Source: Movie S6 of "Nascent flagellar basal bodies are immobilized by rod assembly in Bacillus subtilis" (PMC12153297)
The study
The authors film fluorescently marked flagellar basal bodies, the membrane-embedded bases on which flagella are built, in living B. subtilis. They track individual spots in wild type and in mutants lacking flagellar structural parts or regulatory proteins, to learn how flagella come to be placed on the cell.

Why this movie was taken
It shows cells lacking FlhG, a MinD-like ATPase known from earlier work to control the spacing between basal bodies. The cells make FliM-GFP, a C-ring protein whose bright puncta mark basal bodies, in place of the native FliM. Single-channel (greyscale) time-lapse TIRF, which images the plane closest to the coverslip; cells lie on an agarose pad. By the methods, one image every 250 ms for 1 min, which fits the 241 frames. There is one panel and no printed clock. A white arrow is drawn on the frames, presumably to point out a punctum of interest. Scale bar 2 µm.

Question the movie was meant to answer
How do the positions of basal body puncta, especially near the arrow, behave over one minute in cells without FlhG?

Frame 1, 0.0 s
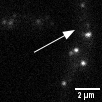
Each flagellum of *B. subtilis* stands on a basal body: a membrane ring and export apparatus, a cytoplasmic C-ring containing FliM, and a rod that crosses the thick peptidoglycan wall. Because FliM-GFP replaces the native FliM, C-rings that have recruited many copies shine as puncta, while unassembled FliM should give only a weak haze. Earlier work found that wild-type basal bodies are spaced in a grid-like pattern at least about 0.4 µm apart and avoid the poles, and that cells lacking FlhG cluster them (PMC12327844). The movie asks whether these bodies are fixed or can still move in the membrane. A rod locked in the wall should hold a body still, whereas one not yet anchored could probably diffuse.

At the start, the cells already carry assembled C-rings, seen as several compact puncta. One is broader and elongated, so it may be two or more basal bodies too close to resolve, and another has a dimmer neighbour about 0.5 µm away. The dimmer puncta may hold less FliM or lie higher in the TIRF field. In line with the arrow, just beyond its tip, a very faint spot lies about 0.8 µm from the elongated punctum; it is the likeliest thing the arrow marks. One frame cannot show which bodies are mobile.

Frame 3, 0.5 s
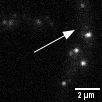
The brightest basal bodies hold their places over this half second. Each compact FliM-GFP punctum, including the elongated one beyond the arrow tip, stays within a few hundredths of a micrometre of where it began. That fits rods already seated in the peptidoglycan, but the interval is too short to prove it. A body diffusing at about 0.01 µm²/s, a guessed value for a large membrane complex, would typically move 0.1 µm or more in this time, whereas one ten times slower could still look still.

The dim neighbour of one bright body changes shape and brightness slightly without leaving its site. With so few photons, this is no more than flicker, so it shows neither movement nor loss of FliM. A dim patch also holds its place about 0.45 µm from the elongated punctum, on its arrow side, and may be another weakly labelled basal body. The faint spot in line with the arrow has dimmed almost to noise, perhaps slightly nearer the elongated punctum, so it could be moving, but this cannot yet be told from noise.

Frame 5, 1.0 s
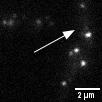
The basal bodies still do not travel: one second in, each bright FliM-GFP punctum remains within about 0.05 µm of its starting place. A body diffusing at the guessed 0.01 µm²/s would typically have moved about 0.2 µm by now, so free movement at that rate is unlikely for all of these bodies together. Much slower diffusion, or confinement to a small patch of membrane, remains possible alongside anchoring by the rod in the wall. If they are anchored, loss of FlhG has not by itself set these assembled bodies loose.

The elongated punctum beyond the arrow tip changes outline, looking rounder and then stretched again, while its centre stays put. Two unresolved C-rings with fluctuating photon counts could do this, so it is not evidence of bodies merging or separating. The dim neighbour of the bright body also keeps its site and spacing, suggesting that low FliM signal alone does not mark a mobile body.

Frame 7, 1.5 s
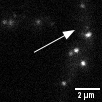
The basal bodies remain in place: no bright FliM-GFP punctum has moved by more than about 0.05 µm, and the gap between the bright body and its dim neighbour is unchanged. After 1.5 s without net movement, any free diffusion of these bodies would probably have to be slower than about 0.001 µm²/s. Anchoring by the rod in the peptidoglycan is still the simplest explanation, but slower or confined motion would only show over a longer time.

The elongated punctum beyond the arrow tip stays stretched along roughly the same axis. This slightly favours two fixed C-rings lying closer than the resolution limit, as expected if cells without FlhG crowd their basal bodies, though one misshapen or very large FliM cluster could look similar. A faint speck recurs about 0.6 µm from it, nearer than the spot in line with the arrow at the start (about 0.8 µm). If these are one object, a weakly labelled FliM assembly is already moving in the membrane, but the signal is barely above the haze.

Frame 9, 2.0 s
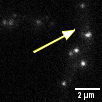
The basal bodies show no net movement over this half second: every bright FliM-GFP punctum keeps its site. The dimmer puncta in the row behind the arrow, probably in another cell, also stay where they were, within the looser limits their weak signal allows. Stillness is therefore not confined to the brightest C-rings, which is what rods held in the peptidoglycan would give, although slow or confined motion remains possible at 2 s.

The dim neighbour of the bright body fades briefly and recovers without shifting, so its C-ring has probably not lost FliM. The elongated punctum beyond the arrow tip looks briefly two-lobed about the same centre, which fits two crowded C-rings but is within the noise. The faint speck beside it sinks into the background, and this could be noise, bleaching or a weakly labelled body leaving the TIRF field. The arrow's new outline is only annotation.

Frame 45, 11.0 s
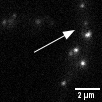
A mobile FliM-bearing body is now clear in the cell near the arrow. From 2.75 to about 8 s one dim FliM-GFP punctum can be followed in every frame, wandering back and forth about 0.75-1.05 µm from the elongated punctum, so the arrow probably points to it. Its steps fit diffusion at roughly 0.006 µm²/s, slower than my guess but far above the bright bodies. It then dims and shifts about 0.25 µm sideways toward the arrow, as if moving up the curved side of the cell, nearly vanishes, and sharpens again about 0.9 µm from the elongated punctum by 11 s. The unbroken stretch makes separate particles or free FliM unlikely there, though identity across the dim spell is less certain. Its rod is probably not yet seated in the peptidoglycan.

The bright bodies keep their spacing over 9 s, moving only by a tiny shared shift that suggests stage drift. Free diffusion faster than about 0.0001 µm²/s is now unlikely for them, which strengthens the case for anchoring without FlhG.

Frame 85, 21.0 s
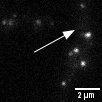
The mobile FliM-bearing body moves toward the elongated punctum and then disappears. From about 0.9 µm away at 11 s it comes to about 0.7 µm by 13-15 s, fades, shows briefly again near its 11 s distance at about 17.5 s, and leaves only haze from then to 21 s. It does not visibly join the elongated punctum. At roughly 0.006 µm²/s it would typically cover 0.3 µm in 3.5 s, and that far around the side of a cell about 0.8 µm wide would lift it some 0.1 µm, probably enough to dim it in the TIRF field. Bleaching or dispersal of a loose FliM cluster would leave the same gap, so its fate is open. The weak glow on the arrow side of the elongated punctum has kept its place and brightness, so it is a separate fixed patch, not the missing body.

The bright bodies keep their spacing apart from about 0.02 µm of shared drift, so bodies that hold their sites coexist with one that wanders. The stable ones are probably held by rods in the wall; the wanderer probably is not.

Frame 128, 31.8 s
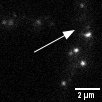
A dim FliM-GFP body is back in the membrane that was empty at 21 s. It reappears at about 25 s, roughly 0.65 µm from the elongated punctum, moves out to about 0.9 µm by 27 s, is lost for a second, and returns to 0.6-0.7 µm by 29-30 s. At 31.8 s it lies about 0.3 µm from the 11 s site. The gap from about 18 to 25 s hides its path, so it could be the earlier body returning from the cell's curved side or a different one. If it is the same body, bleaching or dispersal cannot explain its absence at 21 s.

Over the last two seconds it is dim and intermittent and stays within roughly 0.1 µm. After the larger excursions just before, this is more likely a slow spell of the same diffusion than capture. Its signal is about two-thirds of that at 3-8 s, perhaps because it rides higher on the curved membrane.

The bright bodies and the dim neighbour keep their spacing, consistent with anchoring in cells without FlhG. The elongated punctum varies in outline about a fixed centre, so nothing shows a body joining it.

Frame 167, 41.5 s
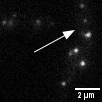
The FliM-bearing body near the arrow, probably a basal body or a precursor of one, is plainly moving in the membrane of this cell lacking FlhG. Its dim FliM-GFP punctum stays 0.6-0.7 µm from the elongated one until 33 s, is lost for nearly two seconds, then wanders 0.6-0.85 µm away with a sideways shift toward the arrow. Over the last two seconds its distance grows from about 0.75 to 1.15 µm. It goes by small uneven steps with a brief halt, the last about 0.13 µm in a quarter of a second. These steps fit diffusion near 0.01 µm²/s; a run this long is uncommon for that rate but not beyond chance, so directed motion is neither needed nor excluded. Its rod has probably not been seated in the peptidoglycan during this run.

The slow spell at 31.8 s was therefore not lasting arrest. Identity is not certain across the gap at 33-35 s.

The bright bodies keep their spacing, as does the dim neighbour despite its changing outline. Fixed and mobile FliM assemblies therefore coexist, and the mobile one moves away from the elongated punctum, not into it.

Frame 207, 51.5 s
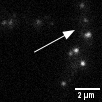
The mobile FliM-bearing body has stopped. From 41.5 s its FliM-GFP punctum is present in every frame at one site about 1.2 µm from the elongated one, with no excursion or gap through 51.5 s, so a chance return or replacement by another body is very unlikely. Its scatter is about 0.025 µm on each axis and does not grow with time, as expected from photon noise on a fixed spot; at the earlier 0.006-0.01 µm²/s it would typically have moved 0.5-0.6 µm in ten seconds. The stop followed a run outward without visible slowing first. A single capture event, perhaps its rod entering a gap in the peptidoglycan, is the simplest reading, although binding to some other fixed structure could look the same, since FliM-GFP does not report the rod.

The body stays dim, like the weaker fixed bodies, and is about as bright as when it wandered in sharp view at 3-8 s, so arrest brings no obvious gain of FliM. The dim patch some 0.45 µm to the arrow side of the elongated punctum flickers but persists, so it is probably a further fixed, weakly labelled body. The bright bodies and the dim neighbour keep their spacing, so nothing has joined or left a resolved cluster.

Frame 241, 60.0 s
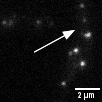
The FliM-bearing body near the arrow remains held to the end of the minute. Its FliM-GFP punctum stays in view in every frame at about 1.2 µm from the elongated one, shifting by no more than about 0.02 µm relative to the bright bodies since soon after it stopped. Free diffusion at the rate it showed earlier would typically have carried it about 0.5 µm in the last 8.5 s, so it is now at least a hundredfold less mobile and as still as its signal allows us to judge. Lasting capture is thus favoured over a pause, perhaps by its rod entering the peptidoglycan, though FliM-GFP cannot show the rod. Its signal has changed little since 51.5 s, by no more than slight bleaching would explain, so no clear growth or loss of its C-ring is seen.

The bright bodies end the minute essentially where they began, as expected if they are anchored. In this cell, losing FlhG therefore does not free assembled bodies, and crowding is not seen to arise by merging. The stretched punctum, which kept the same shape and axis throughout, could be two bodies about 0.2 µm apart that settled there before filming. That would be closer than the roughly 0.4 µm minimum reported for wild type (PMC12327844).

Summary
In *B. subtilis*, a basal body forms in the membrane and its rod crosses the peptidoglycan. A body should move until something holds it, probably the rod. Here the bright FliM-GFP bodies kept their spacing to about 0.01 µm for the whole minute, so they are probably anchored without FlhG. Near the arrow, one dim body behaved differently. A faint spot was there from the start, and from 2.75 s it stood out clearly. Until about 41 s it wandered back and forth, 0.57-1.06 µm from the elongated punctum, at roughly 0.006 µm²/s, and repeatedly dimmed or vanished, for longest between about 18 and 25 s. This fits diffusion in the membrane with excursions around the cell's curved side. From about 39.5 s it moved away from the elongated punctum, and at 41.5 s it stopped. It then stayed in view in every frame at one position to 60 s, within measurement error. Capture, perhaps by rod insertion, is the best reading.

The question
Without FlhG, two behaviours coexist: most basal bodies stay fixed, while a dim FliM-bearing body near the arrow moves, then stops abruptly and stays put. The move-to-stop change at 39.5-41.5 s is followed frame by frame. The wandering phase is equally clear at 2.75-8 s, but later gaps leave it uncertain that one body made every track. FlhG is not required for arrest in this cell. Nor does mobility need loss of FlhG: in the study's wild-type movie, one basal body drifts about 0.3 µm over the minute while its neighbours stay still. That body moves more slowly, but one cell of each kind cannot show whether FlhG alters the rate or frequency of movement or the choice of site; many tracks are needed.

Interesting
1. The body made one of its larger steps, about 0.13 µm, into its final site and was then still, without slowing first. Capture could be a single step, such as the rod entering a gap in the peptidoglycan. I am confident of the stop, not of its cause. Tracking rodless mutants, or labelling rod and FliM together, would test it.

2. The body carries as much FliM signal while wandering in sharp view at 3-8 s as after stopping, and does not brighten in the next 18 s. It is about a quarter as bright as the brightest bodies, or less, but similar to some dim fixed ones. C-ring assembly may therefore begin before anchoring, and the body may remain partial or lie higher in the TIRF field. Moderate confidence; counting FliM-GFP bleaching steps in mobile and fixed bodies would help.

3. The body stops 1.2 µm from both the elongated punctum and the next bright one beyond it, midway between them. Wild-type bodies are reported to keep at least about 0.4 µm apart, and cells without FlhG to cluster them (PMC12327844). This capture therefore did not add to a cluster, although the elongated punctum may hold two bodies only about 0.2 µm apart. If FlhG prevents capture near existing bodies, its loss should permit close captures, not force them. One event could easily be chance. Low confidence; mapping many capture sites with a membrane stain, against simulated random capture and wild type, would test it.

